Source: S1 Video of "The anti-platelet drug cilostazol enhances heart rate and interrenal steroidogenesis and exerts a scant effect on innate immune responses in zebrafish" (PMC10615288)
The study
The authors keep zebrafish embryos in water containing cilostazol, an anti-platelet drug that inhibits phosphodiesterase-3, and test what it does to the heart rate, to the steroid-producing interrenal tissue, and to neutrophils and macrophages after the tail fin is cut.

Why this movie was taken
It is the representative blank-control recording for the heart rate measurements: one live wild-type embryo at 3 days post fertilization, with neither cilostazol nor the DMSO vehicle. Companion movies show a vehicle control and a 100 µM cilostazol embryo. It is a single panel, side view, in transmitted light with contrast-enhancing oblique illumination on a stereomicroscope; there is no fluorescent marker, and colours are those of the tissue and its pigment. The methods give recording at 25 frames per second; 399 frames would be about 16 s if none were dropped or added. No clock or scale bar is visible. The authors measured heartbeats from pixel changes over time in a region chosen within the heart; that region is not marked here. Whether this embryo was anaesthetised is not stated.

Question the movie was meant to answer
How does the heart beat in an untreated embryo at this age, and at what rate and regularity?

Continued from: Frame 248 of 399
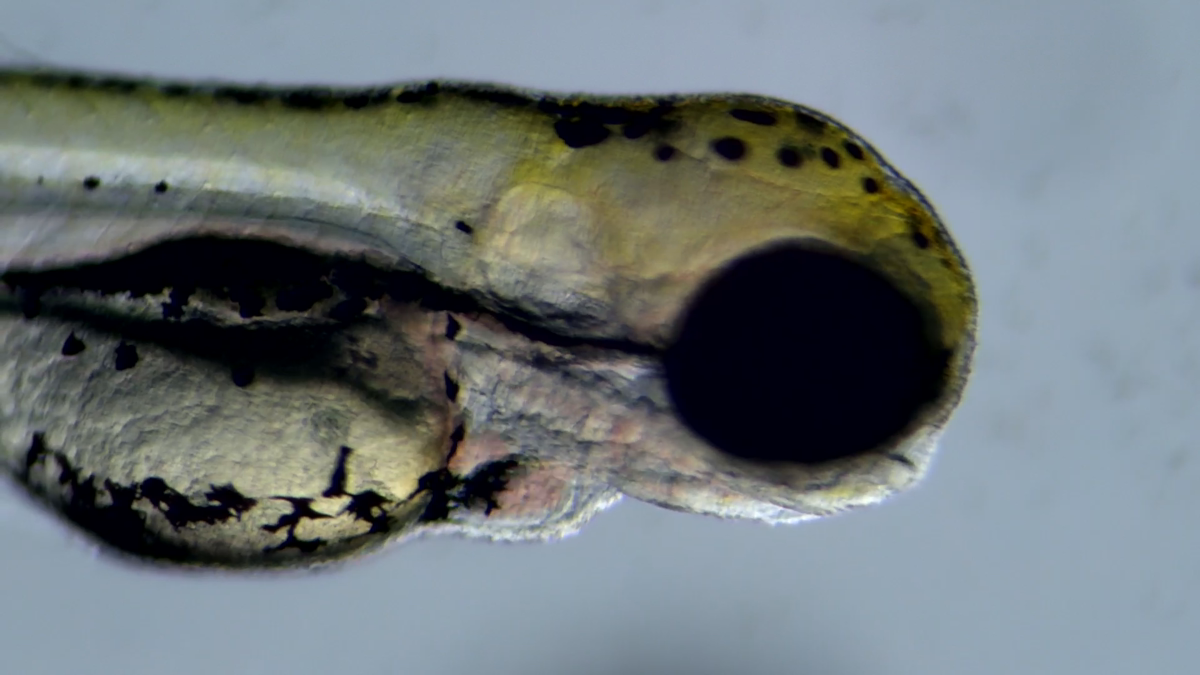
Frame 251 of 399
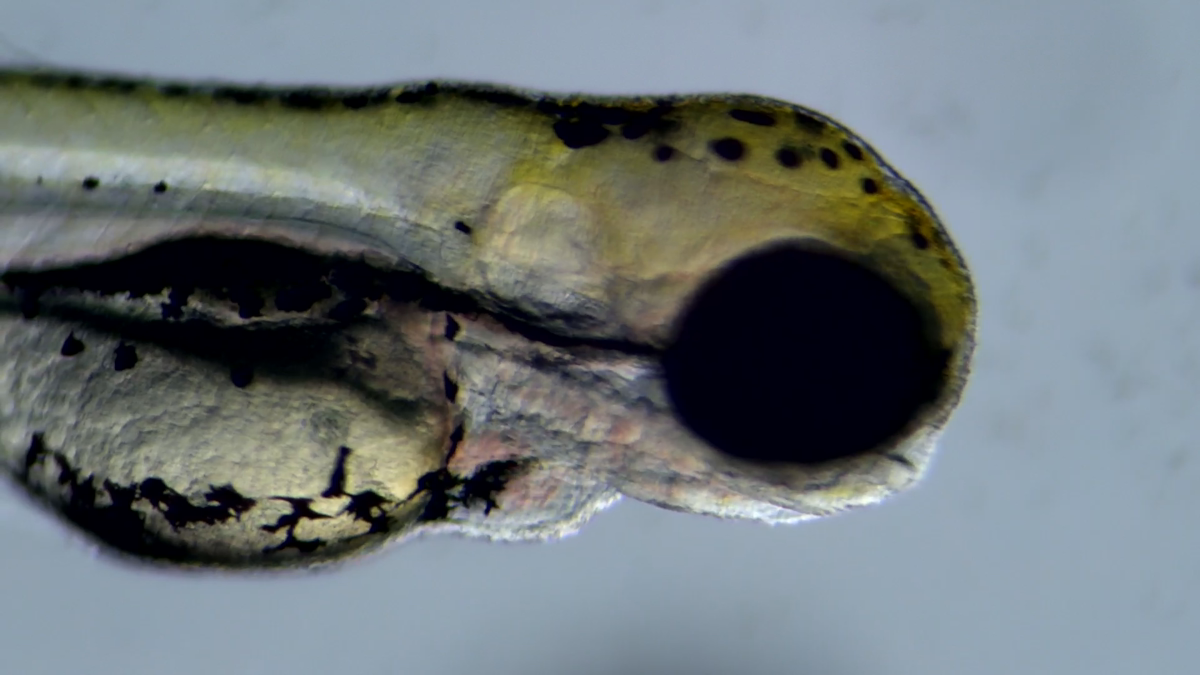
The ventricle carries on ejecting while the atrium refills, the two changing together over three consecutive steps. The ventricle's blood pool pales and shrinks toward the rear, leaving its thick front wall clear around a small lumen. Meanwhile the atrial blood patch lengthens from the front of the yolk toward the ventricle. Venous return is the likely source: in zebrafish generally, the relaxing atrium takes in blood while the closed atrioventricular valve blocks backflow, though the valve itself cannot be seen here.

Ejection is gradual, lasting about 120 ms and nearly complete by frame 250, compared with about 80 ms for the atrial transfer. The atrium is nearly full and neither chamber has begun the next transfer; at the pace of the earlier beats, it should come almost immediately.

The body continues to slip back very slightly without visibly disturbing the beat.

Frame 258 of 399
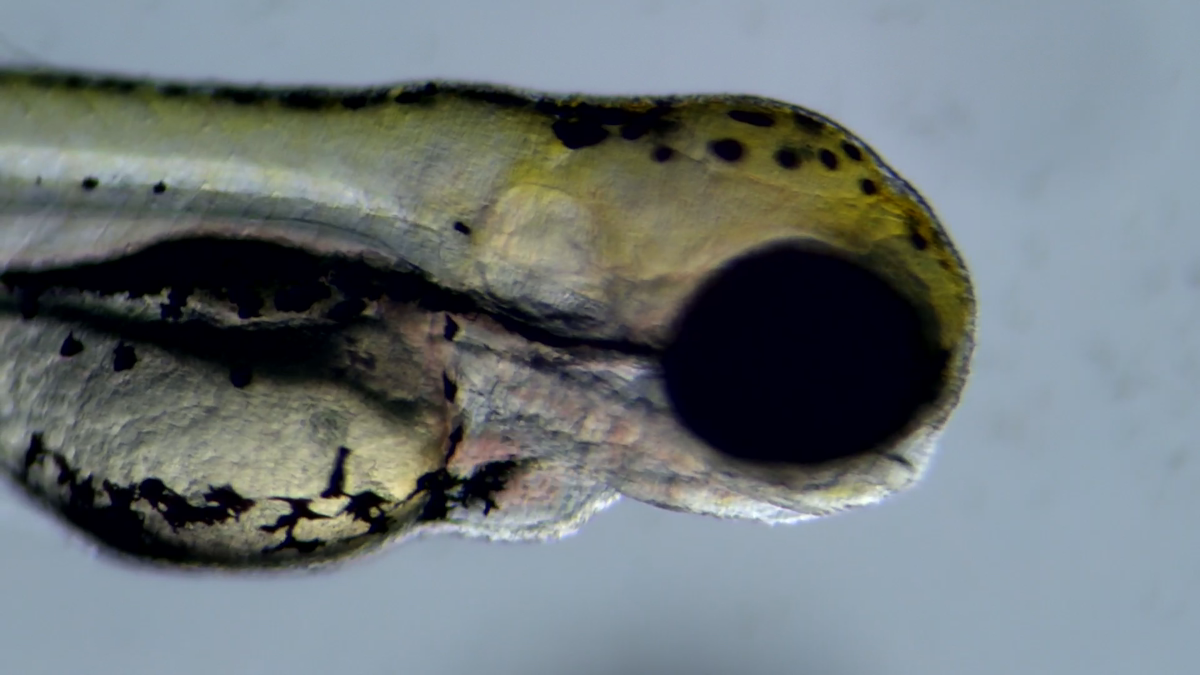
The atrium contracts again at the expected moment, so the heart keeps its pace through the body's movement. The loaded atrium beside a nearly empty ventricle gives up most of its blood by frame 253, leaving it pale and the ventricle densely filled. The ventricle is still full at 255, then pales and narrows toward 258 while the atrium refills against the yolk.

The heart ends almost where it was seven frames earlier. Similar stages, such as first ejection with a fresh atrial patch at 248 and 256, recur seven to eight frames apart. That matches the interval of the beats before the jerk, if frames are evenly timed at 25 per second.

Most of the atrial transfer takes about one step, whereas ejection is spread over several. Timing thus looks undisturbed after the body's jerk, while the body itself goes on slipping slowly back.

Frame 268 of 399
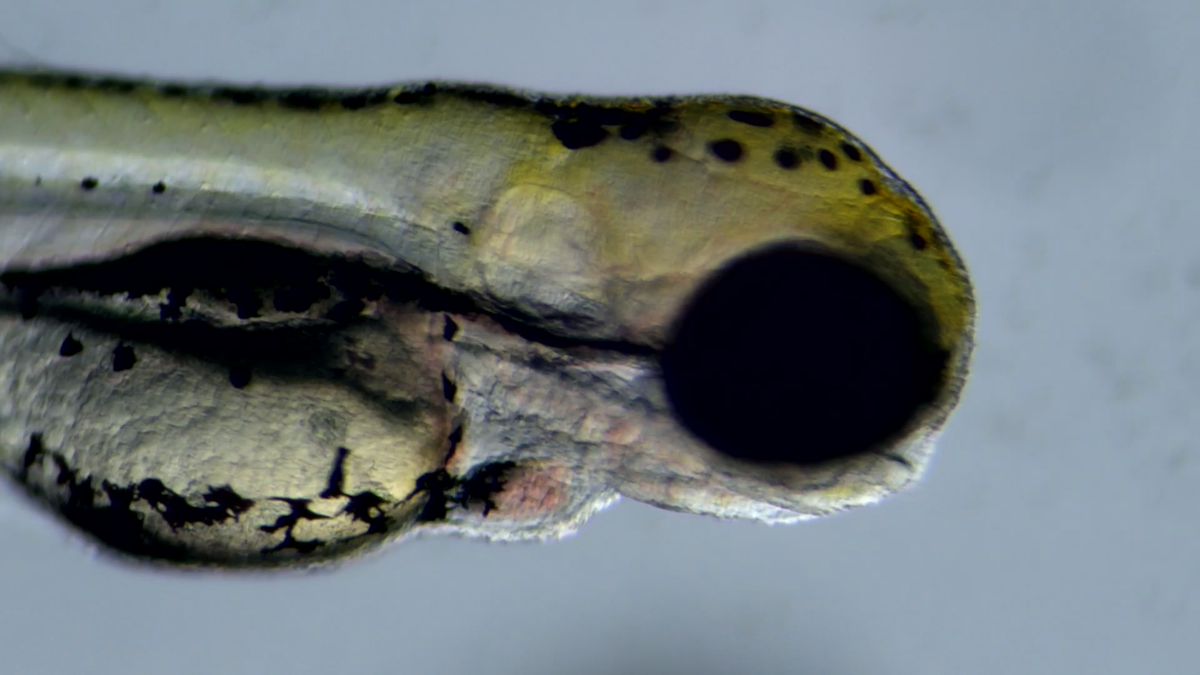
The heart fits one complete beat and the start of the next into this stretch, and its pace holds. The atrium is partway through its squeeze at frame 260, its patch shrinking as blood enters the rear of the ventricle, and by 261 it is pale beside a full ventricle. Ejection is under way at 263, with fresh blood already in the atrium. The ventricle narrows to a small pool by 266, then by 268 the atrium has loaded it again.

Counting from frame 246, the full ventricle beside a pale atrium recurs near 253, 261 and 268. Three beats in about 22 frames gives roughly 3.4 per second, or about 205 per minute, if frames are evenly timed at 25 per second. Intervals of 7, 8 and 7 frames are what frame sampling of a steady pacemaker would produce.

The body creeps back toward its old position, with about two thirds of the jerk still to undo, and leaves no visible change in rhythm.

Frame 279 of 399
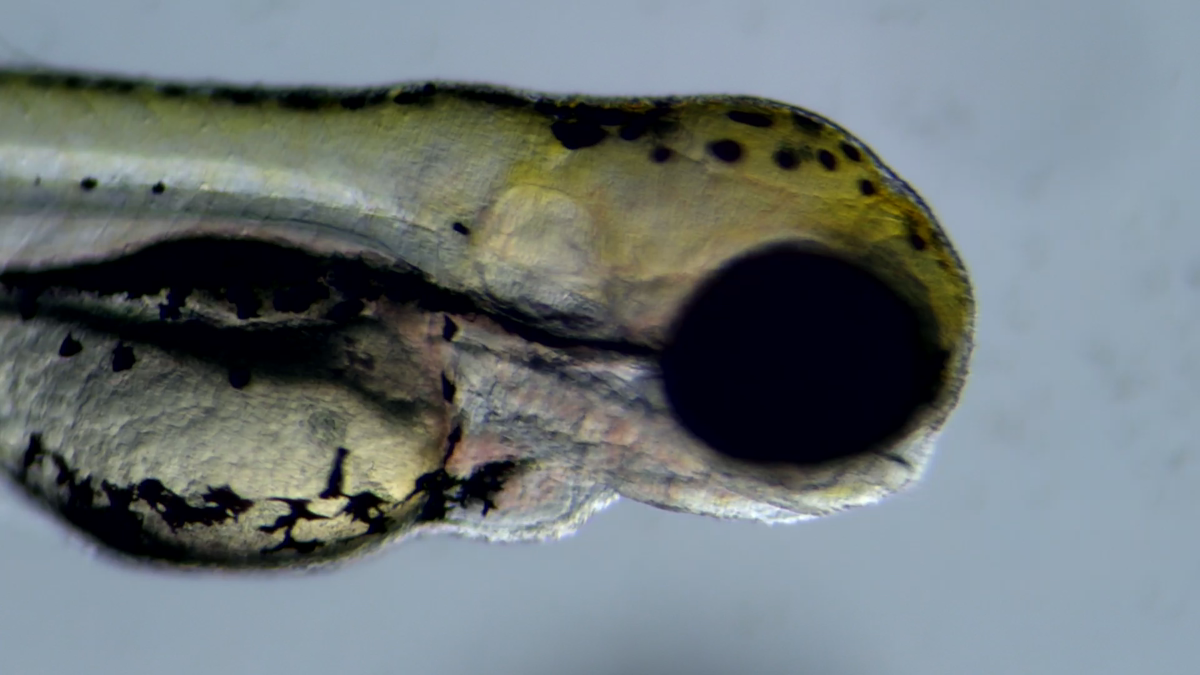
The heart completes another full beat and most of the next ejection without any visible change of pace. The ventricle is densely loaded beside a pale atrium at frame 268, and by 270 fresh blood is entering the atrium at the front of the yolk. Through 272 and 273 the ventricle's pool shrinks and pales as the atrial patch grows. By 275 the atrium has emptied and the ventricle is full again, so the transfer took at most two steps. The same order repeats, with the ventricle pale and the atrium loaded at 279.

Matching stages recur about seven frames apart. Counted from 246, four loaded-ventricle views span 29 frames, or about 3.4 beats per second (roughly 200–215 per minute, allowing one frame of error). A steady pacemaker would produce this, with each atrial contraction followed by a ventricular one and no dropped beat. In this drug-free embryo, that pace presumably reflects normal cyclic AMP turnover, including by PDE3. The body goes on creeping back, about halfway home by now.

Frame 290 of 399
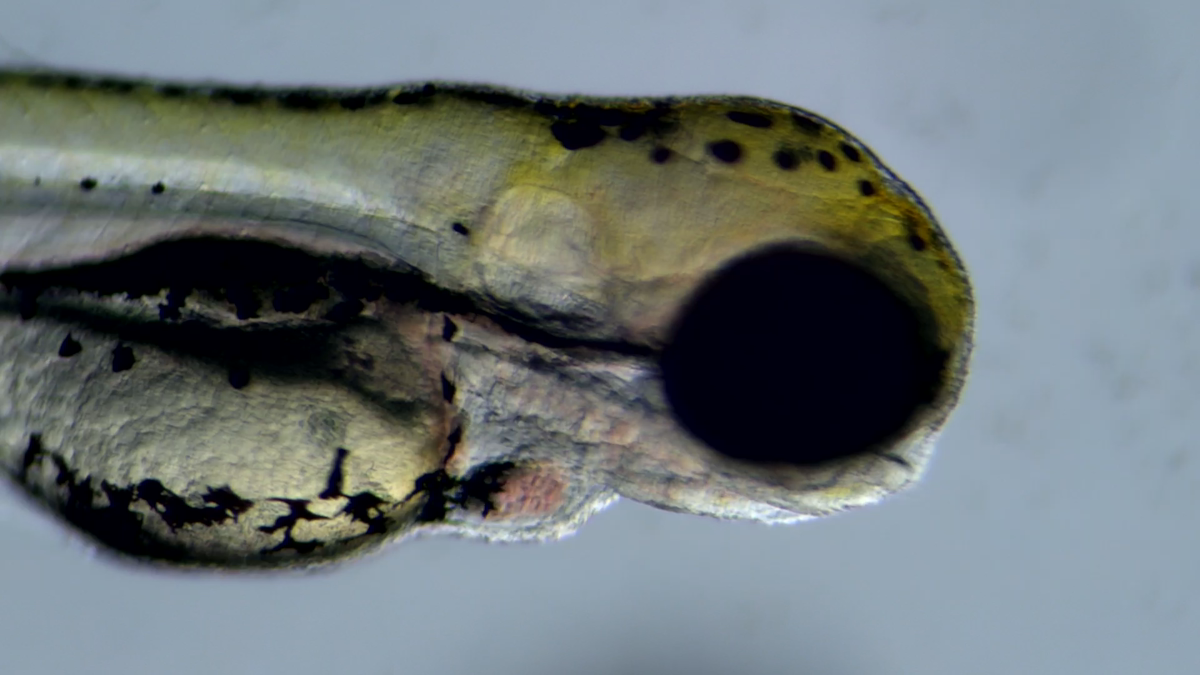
The heart completes two more atrial transfers, and its pace still holds. At frame 279 the atrium is loaded beside a pale ventricle; by 281 blood is collecting at the rear of the ventricle, and by 283 the atrium is pale and the ventricle densely filled. Ejection and atrial refilling are both under way at 285, the ventricle is pale at 286, and the next transfer starts by 288 and fills it again by 290.

Counted from 246, six beats span about 44 frames, narrowing the average to roughly 200–210 per minute if frames are evenly timed. Full-ventricle views at 283 and 290 fall where a steady 7.3-frame beat predicts, so any timing error is not accumulating. Every atrial transfer seen is followed by ventricular ejection, consistent with intact conduction between the chambers.

The full ventricle's blood looks mottled, perhaps packed red cells or early muscular ridges (trabeculae) in the wall; in other embryos, ridges start to assemble at about 72 hours (PMC8916774). The body keeps creeping slowly back.

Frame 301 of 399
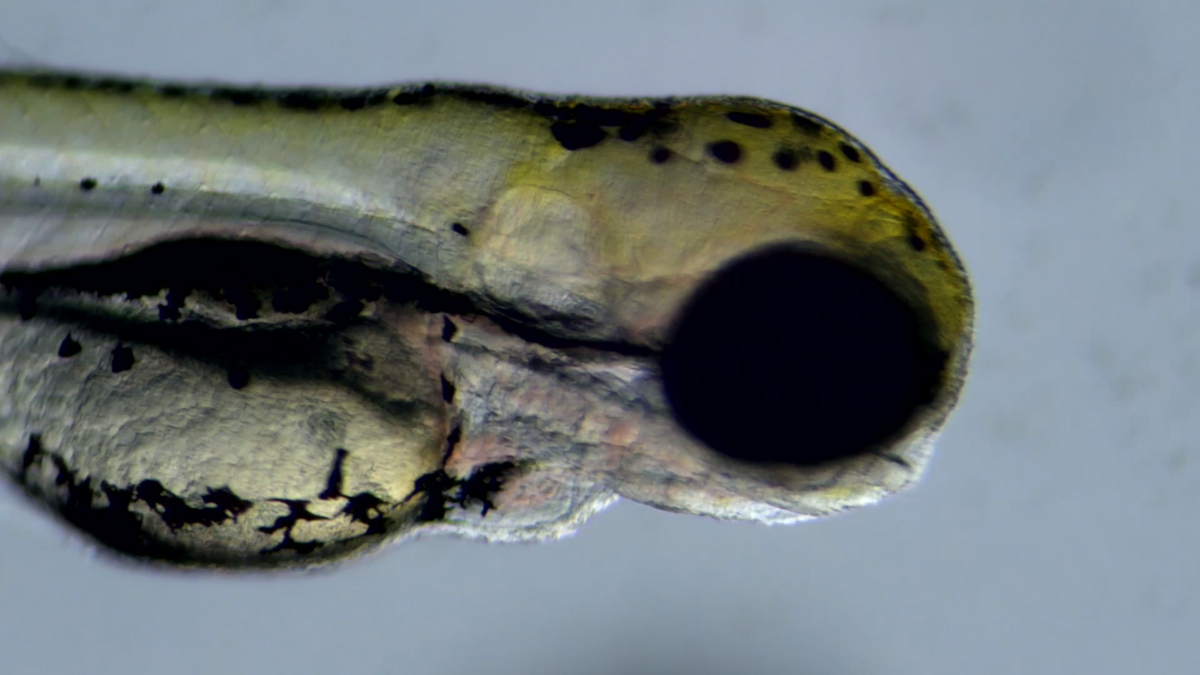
The heart completes one full beat and most of the next ejection, and successive beats match stage for stage. At frame 290 the ventricle is full beside a pale atrium. By 292 it is beginning to pale as blood enters the atrium, and by 294 it is small and pale beside a loaded atrium. The atrium is still loaded at 295 but pale by 297, with the ventricle full again. Frames 299 and 301 then repeat the stages of 292 and 294.

Counted from 246, seven beats now span about 51 frames, still close to 205 per minute if frames are evenly timed.

The pericardial outline barely changes while the ventricle shrinks and the atrium swells. In so snug a sac, ventricular ejection may free space and help draw venous blood into the atrium, though atrial relaxation alone could explain the overlap. Some mottling persists in the paled ventricle, so part of it belongs to fixed tissue, either the ventricle's wall or the skin over it, while packed red cells may add the coarser grain of the full chamber. The body continues its slow return.

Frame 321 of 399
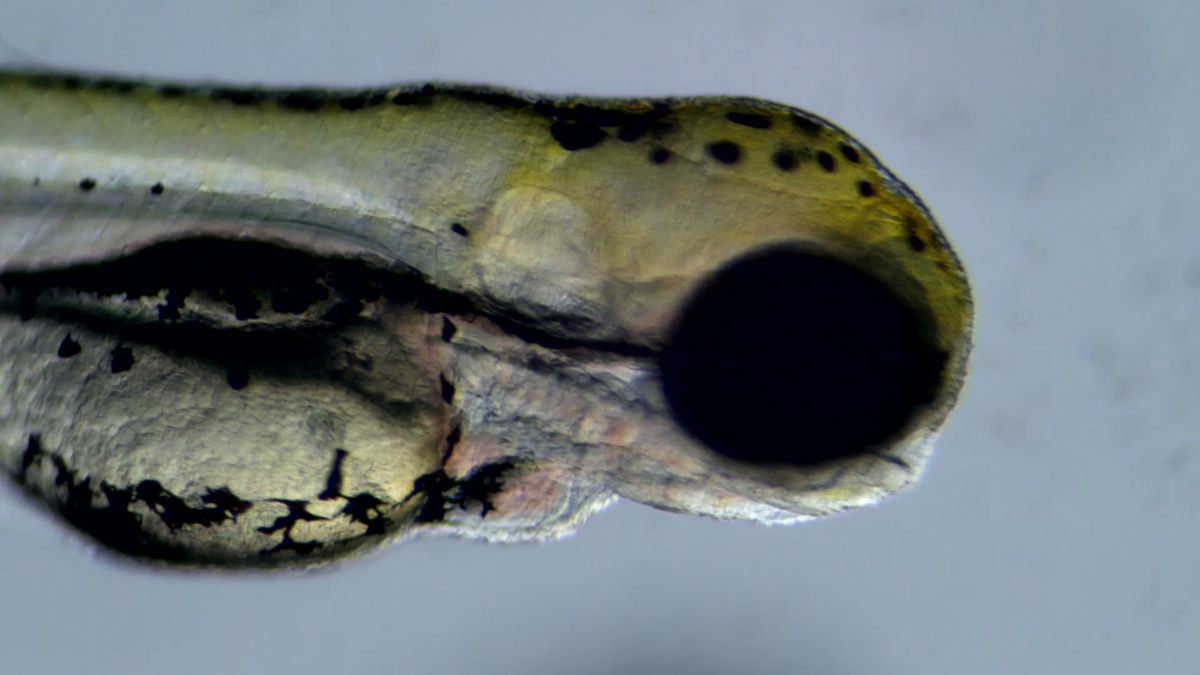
The heart completes nearly three more beats at the same pace, its chambers swapping blood each time. The ventricle is small and pale beside a loaded atrium at frame 301, densely filled beside a pale atrium by 304, and largely emptied again by 308. It is full again at 311 and 318, with a fresh atrial patch and a paling ventricle three frames later in each case, at 314 and 321. Those two matching pairs show the same order of events seven frames apart.

Counted from 246, ten beats now span about 72 frames, or about 208 per minute (205–211 allowing one frame of error), if frames are evenly timed. No transfer is missing, so the pacemaker and atrioventricular conduction appear steady.

Reddish patches in the throat ahead of the heart, probably arch vessels, pulse only faintly, with less than a tenth of the ventricle's swing, and are reddest as the ventricle finishes emptying. That timing fits ejected blood arriving in them, though tissue tugged by the heart could add to it. In zebrafish generally, the elastic outflow tract smooths each ejection, which may explain the weak pulse. The body goes on creeping back.

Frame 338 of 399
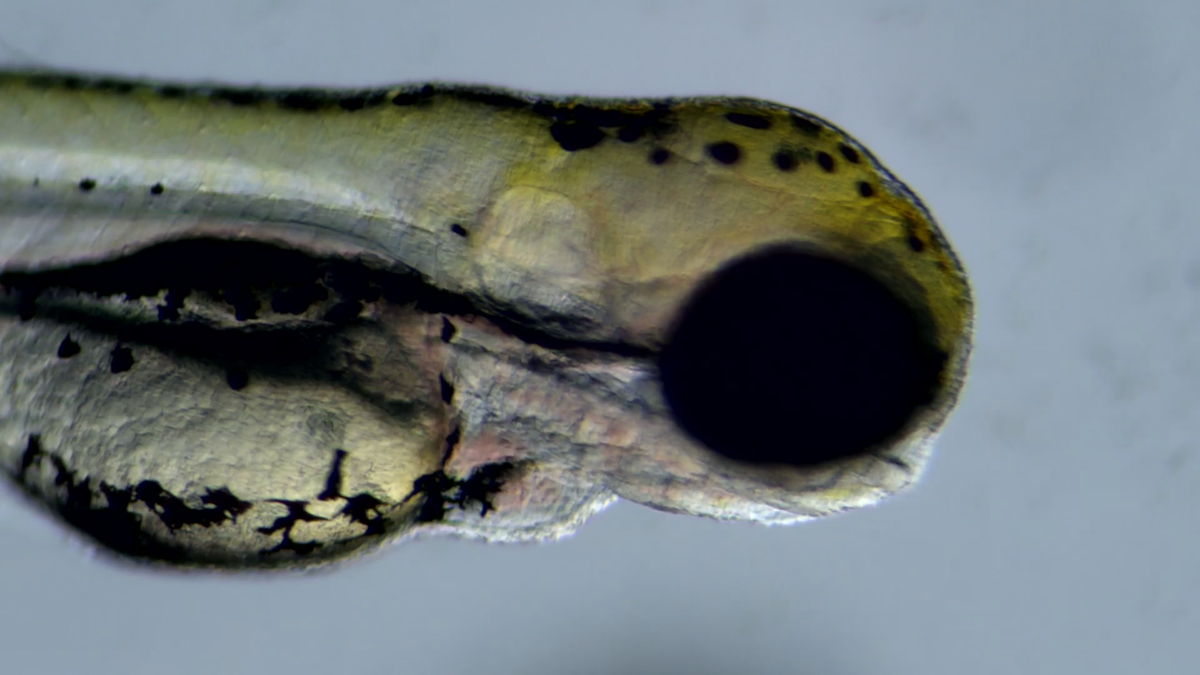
The heart keeps its pace through roughly two and a third more beats, with atrium and ventricle still alternating. The ventricle is ejecting beside a refilling atrium at frame 321 and pale at 324. It is deeply filled at 327 and small again by 329. At 332 the atrium still holds blood while tint gathers toward the rear of the ventricle, as the next transfer begins, and by 333–334 the atrium is pale and the ventricle full. The ventricle is already ejecting at 335, and it is pale again by 338 as the atrium loads.

Frames 335 and 338 match 321 and 324, but the ventricle looks slightly fuller at 335. Two beats of about 7.25 frames last a little over 14 frames, so a steady pacemaker should produce just this slight lag. Counted from early ejection at 248, twelve beats reach about 335, or roughly 207 per minute (about 205–209 allowing one frame of error), if frames are evenly timed.

The body has recovered about three quarters of its jerk and is still creeping back.

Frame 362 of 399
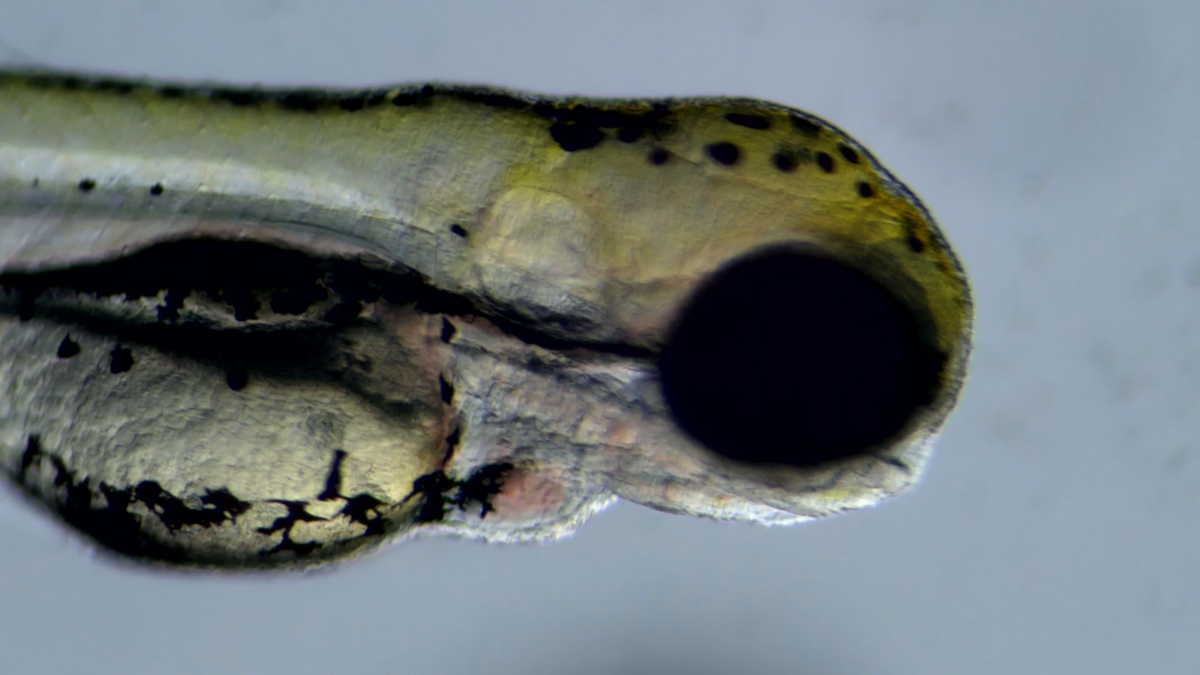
The heart holds its pace through about three and a third more beats, and views eight frames apart give an independent check on its timing. Along one series, the atrium is loaded beside a small, pale ventricle at 338 and again, fuller still, at 346; at 354 it is emptying while dense blood fills the rear of the ventricle, and at 362 it is almost pale beside a broadly filled ventricle. Along the other, the ventricle is full at 342, begins to pale as the atrium refills at 350, and is paler still at 358. Both advance slightly in the order seen in consecutive frames, so each beat lasts a little under eight frames.

Counted from 246, sixteen beats at this pace reach 362, or about 207 per minute (205–209 allowing one frame of error), if frames are evenly timed. The ventricle fills four times, each following an emptying of the atrium, as a steady pacemaker with one-to-one atrioventricular conduction would produce. The body creeps on toward its starting place.

